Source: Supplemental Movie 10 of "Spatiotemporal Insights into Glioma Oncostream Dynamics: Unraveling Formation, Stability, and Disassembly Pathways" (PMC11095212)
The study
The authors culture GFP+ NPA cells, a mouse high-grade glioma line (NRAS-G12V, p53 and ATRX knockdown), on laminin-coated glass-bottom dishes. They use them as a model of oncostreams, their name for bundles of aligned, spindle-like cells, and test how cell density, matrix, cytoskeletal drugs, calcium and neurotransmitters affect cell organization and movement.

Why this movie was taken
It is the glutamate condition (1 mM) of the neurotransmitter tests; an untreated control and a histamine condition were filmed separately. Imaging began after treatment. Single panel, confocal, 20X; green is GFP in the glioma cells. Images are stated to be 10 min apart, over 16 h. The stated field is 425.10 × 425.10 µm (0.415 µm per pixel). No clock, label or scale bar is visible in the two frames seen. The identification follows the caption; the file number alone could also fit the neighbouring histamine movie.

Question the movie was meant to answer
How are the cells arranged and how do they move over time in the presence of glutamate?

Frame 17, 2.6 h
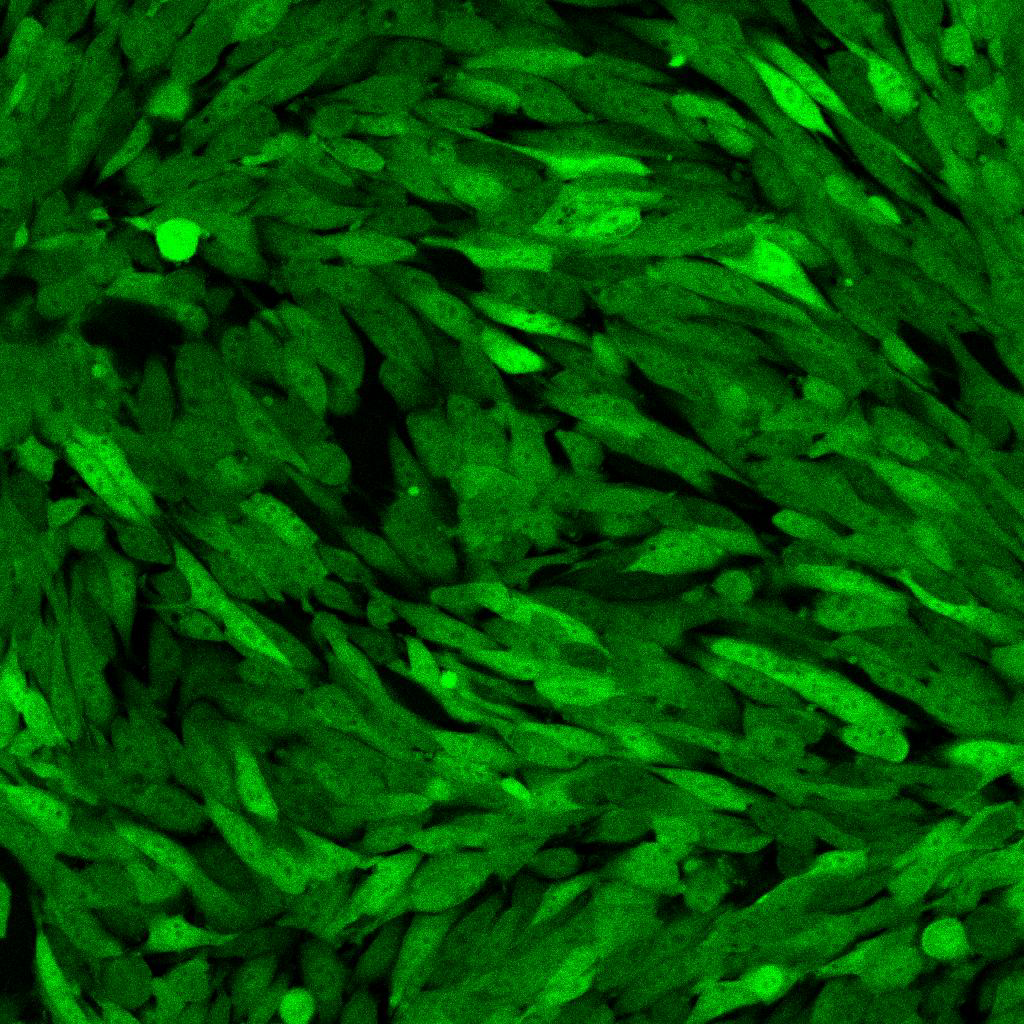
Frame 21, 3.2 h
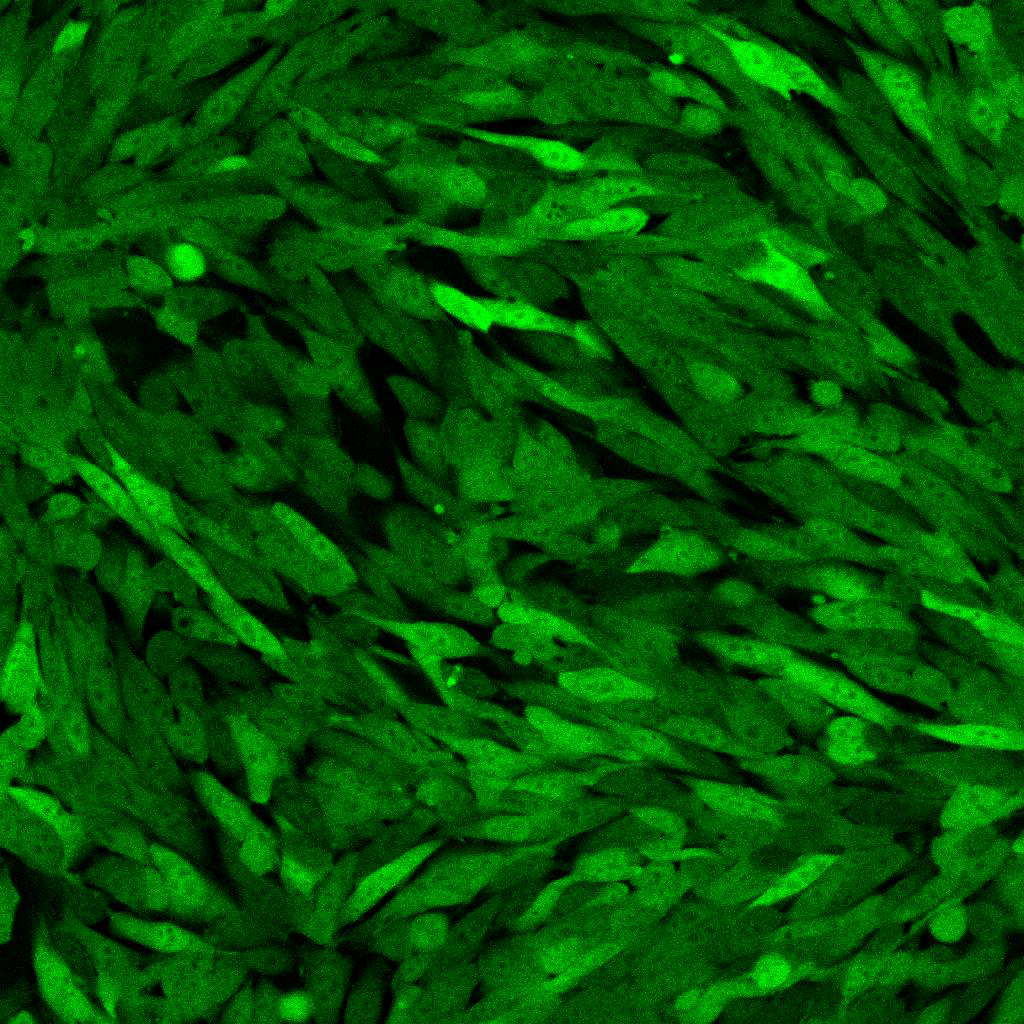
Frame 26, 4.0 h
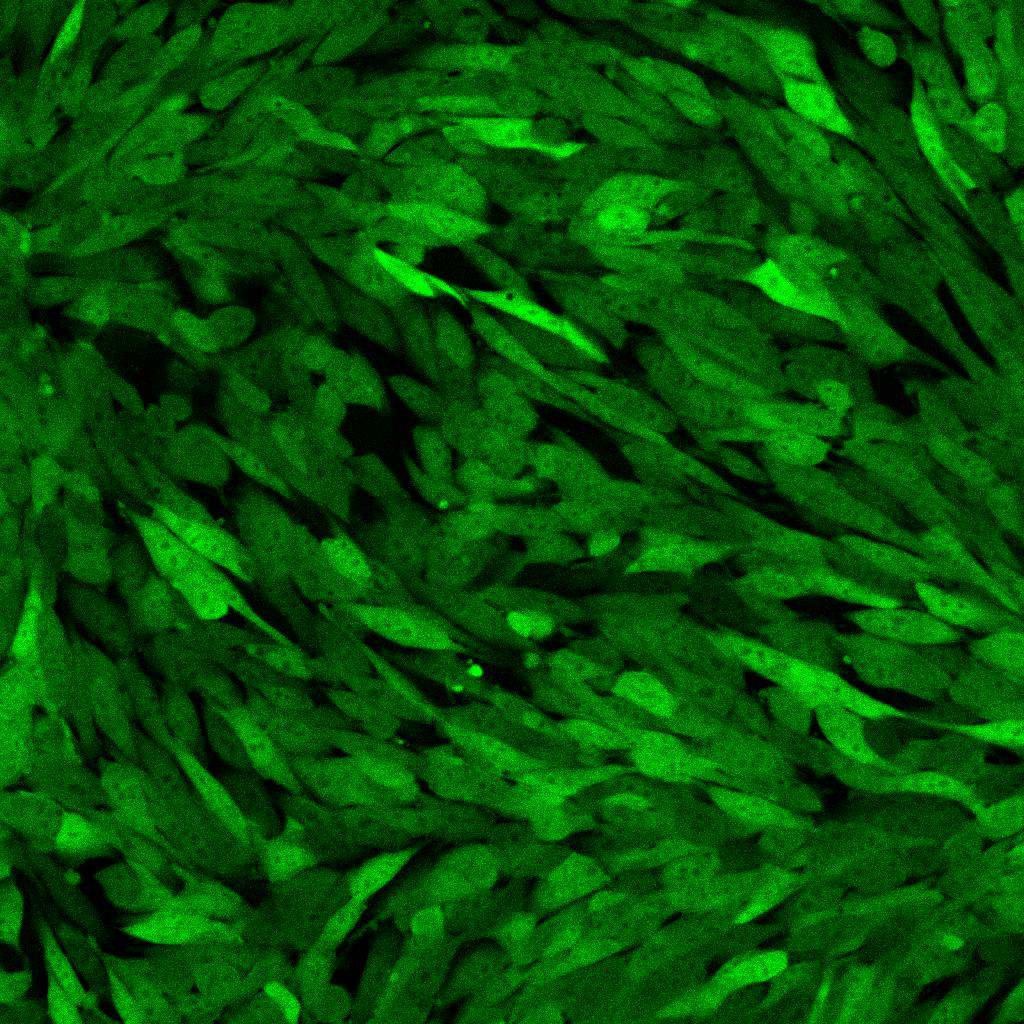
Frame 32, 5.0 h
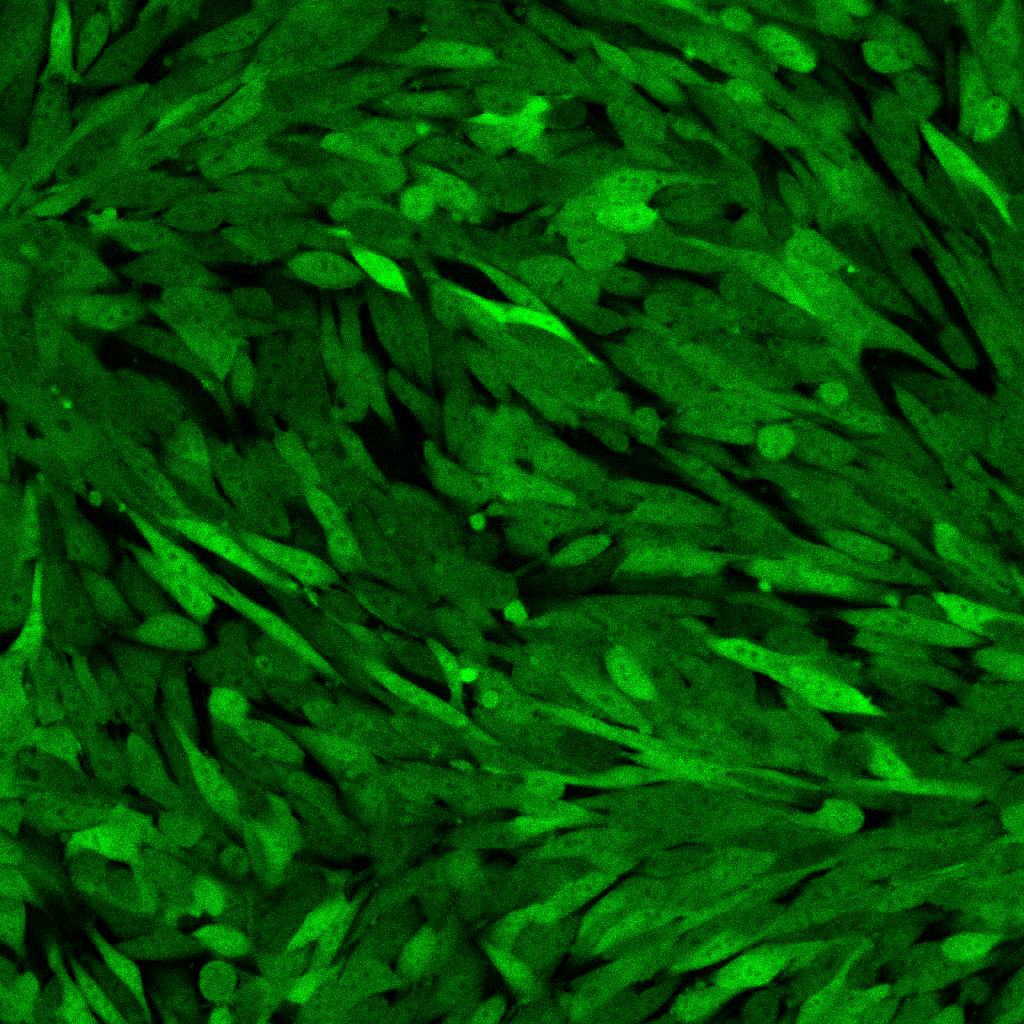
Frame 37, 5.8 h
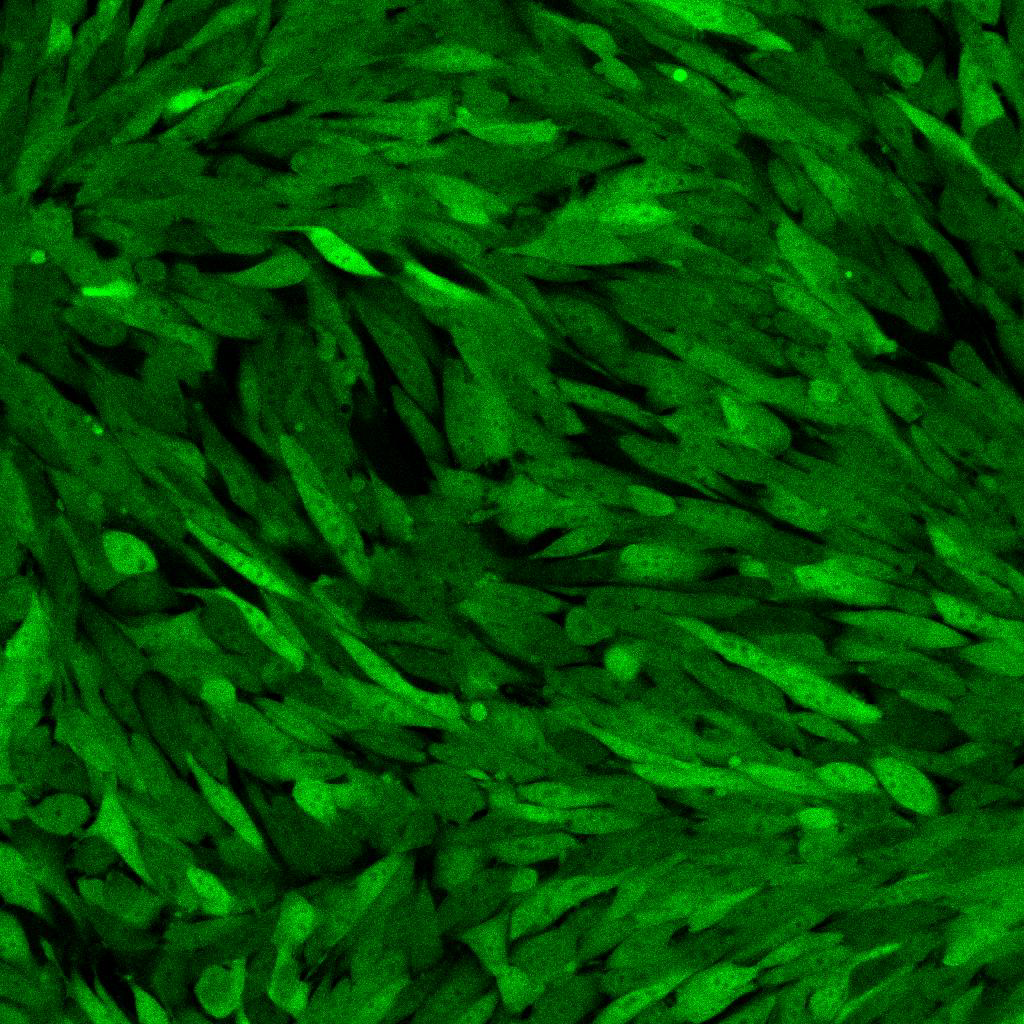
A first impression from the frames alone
A bright cell apparently makes a long one-way run, and a second bright spindle later follows its route. Frames: the fast central cell near 2.3 h can be linked, with some uncertainty, to the leading bright spindle near the upper left at about 7-8 h. That gives very roughly 150 µm of net travel in one direction, although its speed varies. A second bright spindle behind it moves the same way and by 9.5-10.0 h lies near the leader's earlier position as the long needle. The notes describe bursts and opposing neighbours; this would add persistent polarity over hours and possible path reuse. Inference: the second cell could be guided by a matrix trail, a low-resistance lane or contact with the leader, or simply share the local axis.

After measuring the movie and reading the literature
Two glioma cells share one lane; trail unproven
One bright tumour cell really does run about 178 µm in six hours through a packed sheet, but the second cell was already ahead on the same lane, was overtaken, later moved the same way and then turned back, so this single pair gives no good evidence that it followed a trail.

In a packed sheet of spindle-shaped mouse glioma cells treated with glutamate, the first reader suspected that one bright cell made a long one-way run and that another later took its route. This concerns one pair in one field. The tests that would settle a trail, a matrix label or a perturbation, cannot be done on this movie.

The run is real. Cell A rests for two hours, stretches toward the upper left, and then moves 178 µm net in 6.0 h, about 30 µm/h, almost straight, in bursts with a slow spell between. Overlays show no swap and an independent linker agrees. The published mean for this condition is 11.74 µm/h. A is not unique: 6 of 32 long-lived bright tracks here, after removing one tracking error, covered at least 90 µm in 4.8 h, against 2 of 26 untreated and 0 of 34 with histamine. One of these ran about 148 µm the opposite way along its own axis.

The following story is weaker. Cell B began ahead on the lane and A squeezed past it at about 3 h. B drifted back the other way, stayed near its origin until about 5 h, and only then ran 117 µm toward the upper left. From about 10 h it turned round and travelled some 58 µm back. A directed trail predicts none of this.

The overlap test gave a mixed answer. B stayed on average 6.1 µm from A's path, and fits a line drawn through the average cell orientation from its own start at 4.0-4.5 µm, much like the median of 5.0 µm for 31 bright tracks. But orientation lines started equally far apart elsewhere come that close in only 2.1% of 336 pairs. So field-wide alignment does not by itself explain the closeness. The two cells' own orientation lines are about 7.7 µm apart, so a locally converging lane would, and the pair was picked for looking close. Four of five bright tracks in the corridor moved up-left, too few to judge. Orientation in the first two hours predicts the routes poorly. Pooled over bright cells, a later cell on another's path moved the same way in 25 of 60 pairs here, 11 of 18 untreated and 14 of 24 with histamine.

The paper already classes this movie as a two-way stream and plots its tracks and speeds. The nearest earlier paper I opened reports the same two-way motion in gliomas. Dense neural progenitors also shuttle, and footprint guidance is known on micropatterns.

Seen: A's persistent run, the overtaking, B's later run and reversal. Inferred: guidance by the common axis or a converging lane. Unsupported but not excluded: undirected path reuse. Only the single-pair description is new.

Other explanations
1) Matrix or footprint trail from A guides B (about 8%). For: B ran after A, within 6.1 µm, closer than 98% of 336 matched orientation-line pairs. Against: B was on the lane first, waited 2 h while moving the other way, later reversed; no same-direction bias in 60 lagged pairs. An undirected trail is not excluded and needs a matrix label, unavailable here.
2) Low-resistance or locally converging lane (about 13%, overlaps the favoured account). For: dark gaps border the lane, A elongates before squeezing through, and B's overlap is closer than field-wide alignment predicts. Against: not separable from the axis; A did not open it for B.
3) Contact with the leader pulls B (about 2%). For: apposition at frames 18-26. Against: B moved away after contact and centroid distance then was mostly 47-80 µm.
4) Identity swap (about 1%). Against: continuous in every checked step; the independent linker agrees.
5) Drift or display artefact (under 1%). Against: small field shifts; other cells move the opposite way.

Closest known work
Nearest opened: PMC9232499 (matched passages): oncostream 'streams' in explants and in vivo, aligned spindle cells moving in equal but opposite directions, 5.5-9.95 µm/h in vivo. Same: axis-bound motion both ways in the same group's gliomas. Differs: population statistics, no single-cell overtaking or run history. Left as new: only the description of one overtaking pair and one fast 6-h run.
PMC11923915 (opened, matched passages): dense neural progenitors align by steric exclusion and travel back and forth with stochastic reversals about every 1-2 h. Same: shuttling along the axis, as B does. Differs: normal cells; A's 6-h run is longer than that mean interval.
PMC8257581 (opened, matched passages): cells on micropatterns leave long-lived footprints that guide later movement, the mechanism the trail reading would need. Differs: isolated cells on clean patterns, not a confluent sheet.
PMC7244185 (search abstract only): model in which elongation increases stream formation.
PMC12247727 (search abstract only): gliomas as active nematics with defects.
PMC10198726 and PMC3367809 (search abstracts only): follow-the-leader in neural crest by matrix remodelling or contacts; not shown here.

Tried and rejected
The first seeded tracker lost A at frame 15 and merged it with B; replaced by hand anchors with local refinement and overlays. Whole-field LoG tracking failed its positive control (A and B broken into pieces), so its statement that no other cell runs as far is not used. Bright-cell linking recovered A and B and is used, but covers only the brightest cells. Its top hit, track 126, changes identity near frames 50-52, so its 160 µm is discarded. Track 225 (126 µm) was overlaid but its start is dim, so it is counted and not relied on. Concurrent-neighbour counts at 20 px (7 pairs or fewer) are too small to use. Masking bright cells from the orientation field was added because their edges could make the fit circular. My first claim that a shared axis fully accounts for the overlap was withdrawn after the matched null came out against it. Not possible here: matrix label, membrane label, mosaic colours, perturbation.

